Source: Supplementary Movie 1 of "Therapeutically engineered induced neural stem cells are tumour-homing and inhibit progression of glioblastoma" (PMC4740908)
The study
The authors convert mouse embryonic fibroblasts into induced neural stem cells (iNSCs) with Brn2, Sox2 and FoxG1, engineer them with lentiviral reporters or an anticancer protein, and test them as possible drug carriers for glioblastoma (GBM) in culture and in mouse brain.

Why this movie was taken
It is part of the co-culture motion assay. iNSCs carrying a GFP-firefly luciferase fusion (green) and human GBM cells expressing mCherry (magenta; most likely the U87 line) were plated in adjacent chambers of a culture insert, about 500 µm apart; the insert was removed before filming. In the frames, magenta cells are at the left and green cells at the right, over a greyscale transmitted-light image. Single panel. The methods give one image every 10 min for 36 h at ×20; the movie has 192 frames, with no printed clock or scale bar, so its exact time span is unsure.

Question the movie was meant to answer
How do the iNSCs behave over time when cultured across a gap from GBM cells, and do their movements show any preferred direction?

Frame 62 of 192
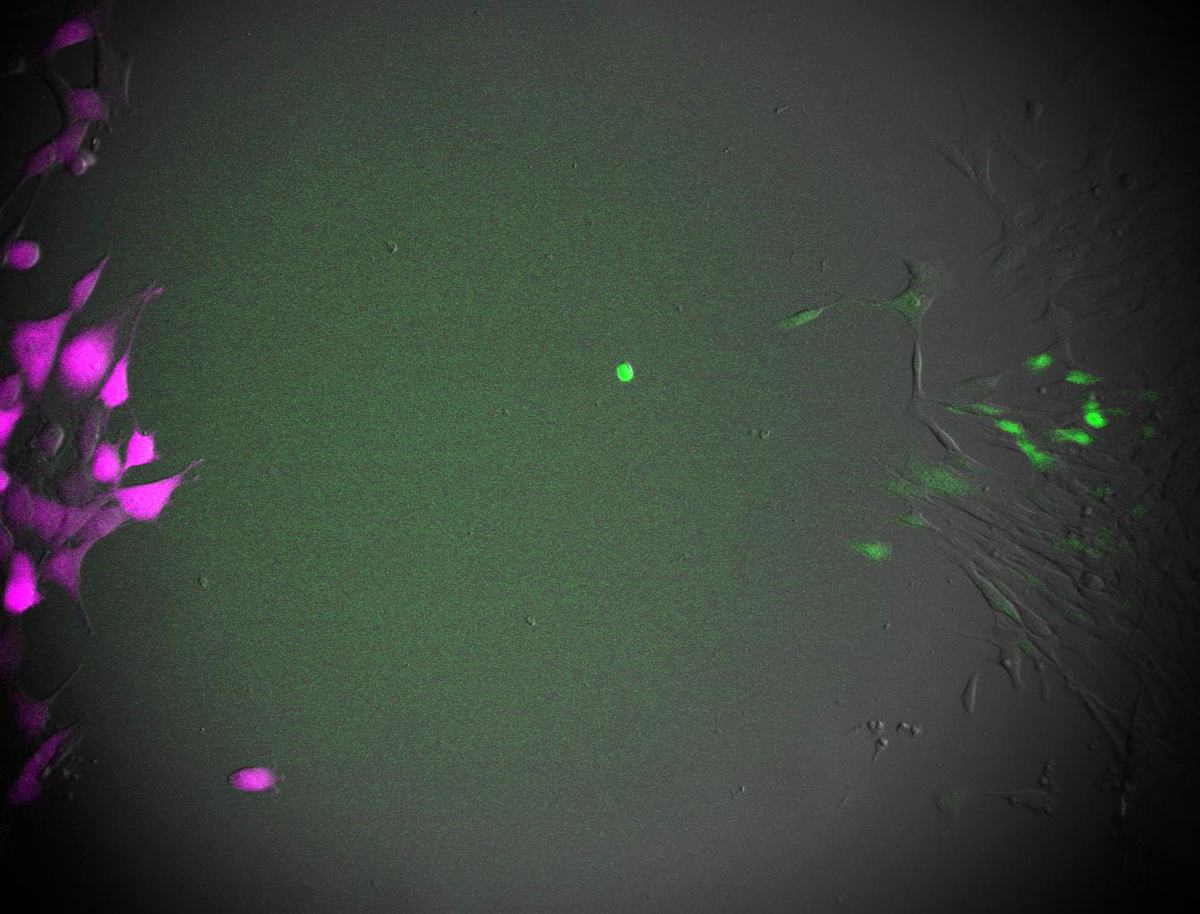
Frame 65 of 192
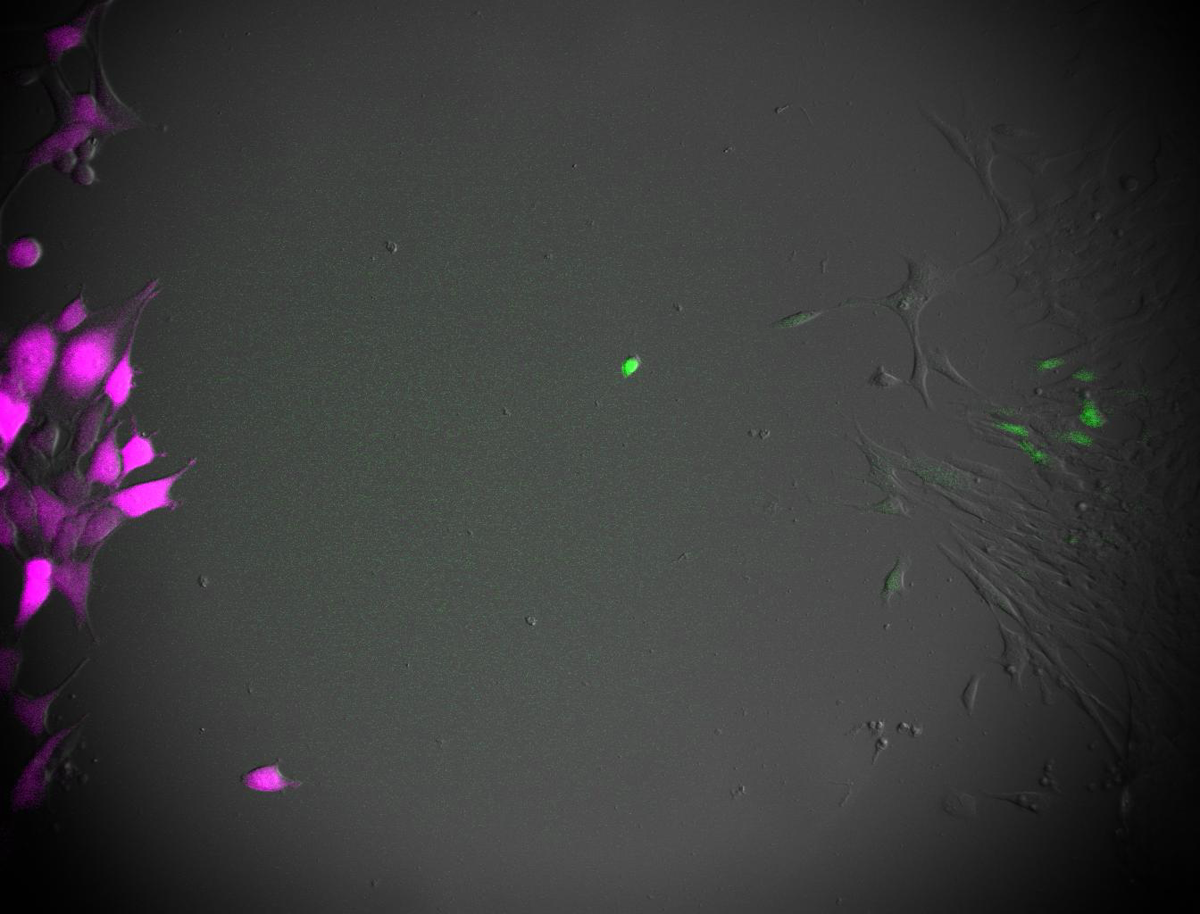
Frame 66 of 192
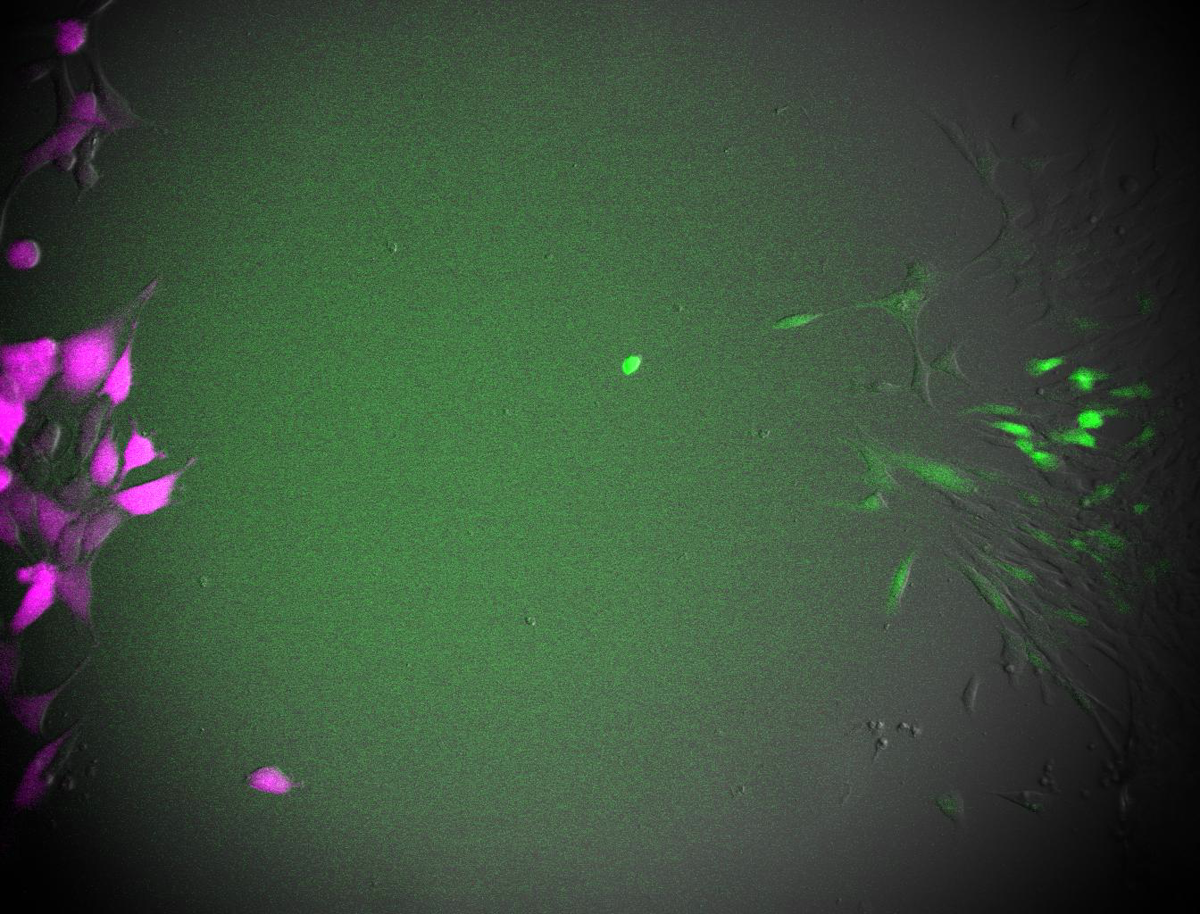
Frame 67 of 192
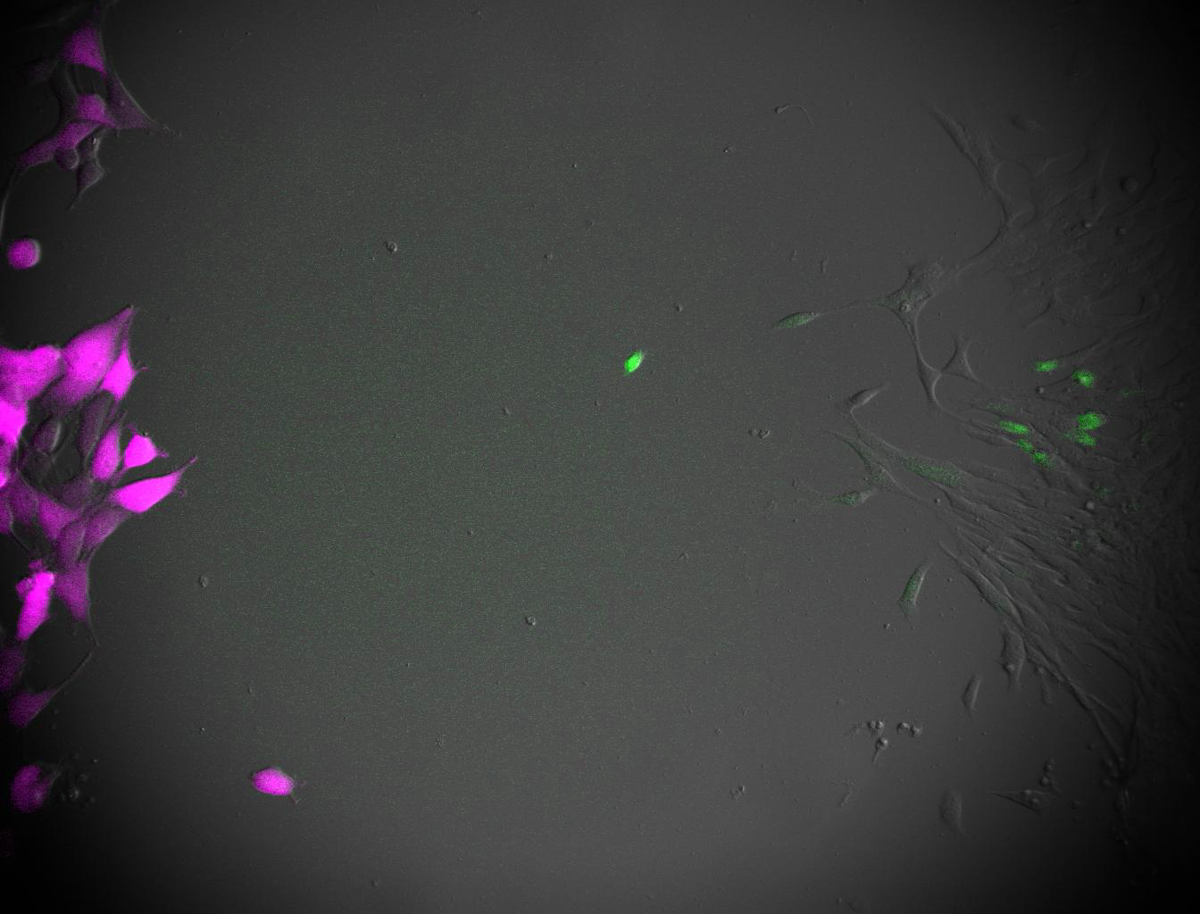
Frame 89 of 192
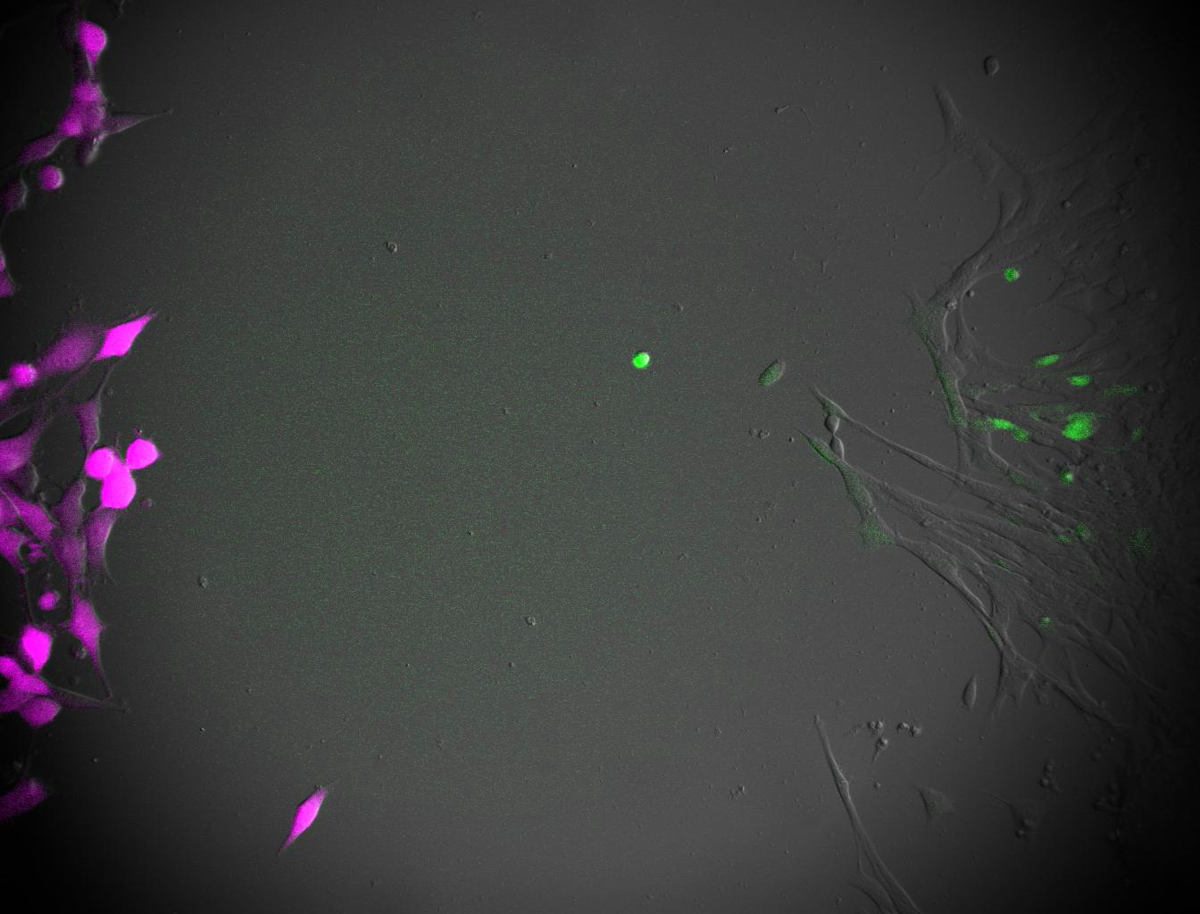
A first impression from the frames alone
The brightest GFP cells stay mostly in the rear while dim or unlabelled spindles do much of the migrating. Seen: in frames with good GFP detection (62, 66, 90, 105, 107, 111, 167, 175), the brightest attached cells are mainly compact and lie back in the sheet, whereas the elongated front cells are dim, and a persistent late leader (about 137-180) has no clear signal. The field edge is darker, so shading should hide this pattern rather than create it. Inference: two subpopulations may exist, such as converted iNSCs and incompletely converted, fibroblast-like cells that migrate more. Thin spread cells also look dimmer, and the branched GFP-positive leader is an exception. If real, population-level migration may not represent the reprogrammed cells.

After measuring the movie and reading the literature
Glowing stem cells do join the migrating stream
In this one film the brightest green cells lie mostly at the back at first, but green cells later make up much of the migrating stream; at least 4 of 13 cells moving on their own show no detectable green, which may simply mean they missed the added label rather than that they are not stem cells.

Two needed tests cannot be run here: the filmed cells were never stained, and rear cells cannot be scored for missing label because the green is clipped there. So whether the unlabelled movers are unconverted is untested, and so is whether movers lack label more often than stayers.

The reader's picture holds for mid-movie. The ten brightest GFP objects are all at the rear in frames 90 and 107, and seven of ten in frames 62 and 66, although green background falls steeply there. It does not hold later: in frames 167 and 175 five of ten lie forward in the stream, and elongated GFP objects ahead of x=1000 rise from 10 of 36 in frame 90 to 26 of 54 in frame 167 and 22 of 41 in frame 175. Labelled cells therefore take part in the advance; the sheet moved too, so this is not a speed comparison.

Integrated GFP has no significant trend with position in six of six main-movie frames. In 53 tracks, brightness does not predict movement toward the tumour (rho -0.14, p=0.33), but only a moderate effect would have been seen. Movie 4 partly goes against me: its leading tenth has less integrated GFP in four of four frames, below p=0.05 in two, uncorrected for vignetting.

The overlay itself misleads. Green gain jumps between frames. The stream-tip leader that I take to be the reader's dark one is above background in six of six bright frames, marginally in one. Fig. 3b, the same field with GFP alone, shows many rear green cells at the start and a green stream at 24 h. Some bright rear cells are rounding or fragmenting.

Unlabelled movers do exist: four of 13 isolated spindles show no detectable GFP in two frames, six are clearly labelled, and three are uncertain. This does not make them fibroblasts. GFP came from a separate virus; unmodified iNSCs, which carry no GFP, are nestin-positive spindles; and in Fig. 1f Sox2 does not visibly follow GFP.

I put uneven labelling plus cell shape, crowding and display at about 70%. Incompletely converted movers, or bright cells held back by poor health, remain possible at about 10% each. The lesson is modest: GFP tracking in this film misses some movers, and its overlay is a poor guide to which cells carry the label.

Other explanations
1) Unlabelled or dim spindles are incompletely converted cells that migrate more (about 10%). For: spindle shape; 4/13 movers with no detectable GFP; Movie 4 leaders dimmer; patchy Sox2. Against: GFP came from a separate virus; GFP-free iNSCs are also nestin-positive spindles; at least 6/13 isolated movers are labelled; some broad flat GFP-poor cells stay at the upper right (by eye, not counted). Not excluded: nothing was stained in this assay.
2) High GFP load or poor health holds back the brightest cells (about 10%). For: rounding and fragmenting bright cells, rear bright cells in f62-107, dimmer Movie 4 leaders. Against: no brightness-speed relation in 53 tracks, a test able to see only moderate effects.
3) Pure optical artefact (about 5%). Shading works against the rear brightness in the main movie, but clipping and changing gain hide dim cells, and Movie 4 vignetting is uncorrected.
4) Position alone: cells further back move less whatever their brightness (rho -0.29, p=0.037). Compatible with the main explanation; remaining 5% for this or unknown causes alone.

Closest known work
PMC4740908 (source, opened): uneven GFP is visible in Figs 1f and 3b; not related to movement. PMC1397869 (opened, passages): undifferentiated ES cells are more mobile but unselective, neuralized ones selective toward glioma; nearest parallel for 'less converted, more mobile', but different cells, transwell counts and no labelled/unlabelled comparison. PMC7011554 (opened, passages): fibroblast-derived iNPCs migrate less than astrocyte-derived ones; compares origins, not cells within a culture. PMC4417590 (abstract only): silencing of lentiviral CMV-GFP in blood progenitors. What is left as new: only the small count that 4 of 13 isolated movers in this film carry no detectable label.

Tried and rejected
Integrated GFP vs position, main movie: no trend. Brightness vs speed: none, low power. First count of 6/13 unlabelled movers used fixed lines and an inflated null; redone with a position search in two frames and a matched null, giving 4/13 clearly undetected. Lines inside the stream are contaminated by neighbours and were dropped. Whole-strip GFP median moving from x about 1040 to 918 was dropped as main evidence because floating bright balls contribute; elongated blobs at x>=800 were used instead. Movie 4 leading tenth: mean and integrated GFP lower, against the simple 'thin cells only' reading. Eight literature searches returned no paper comparing labelled and unlabelled iNSC movers.

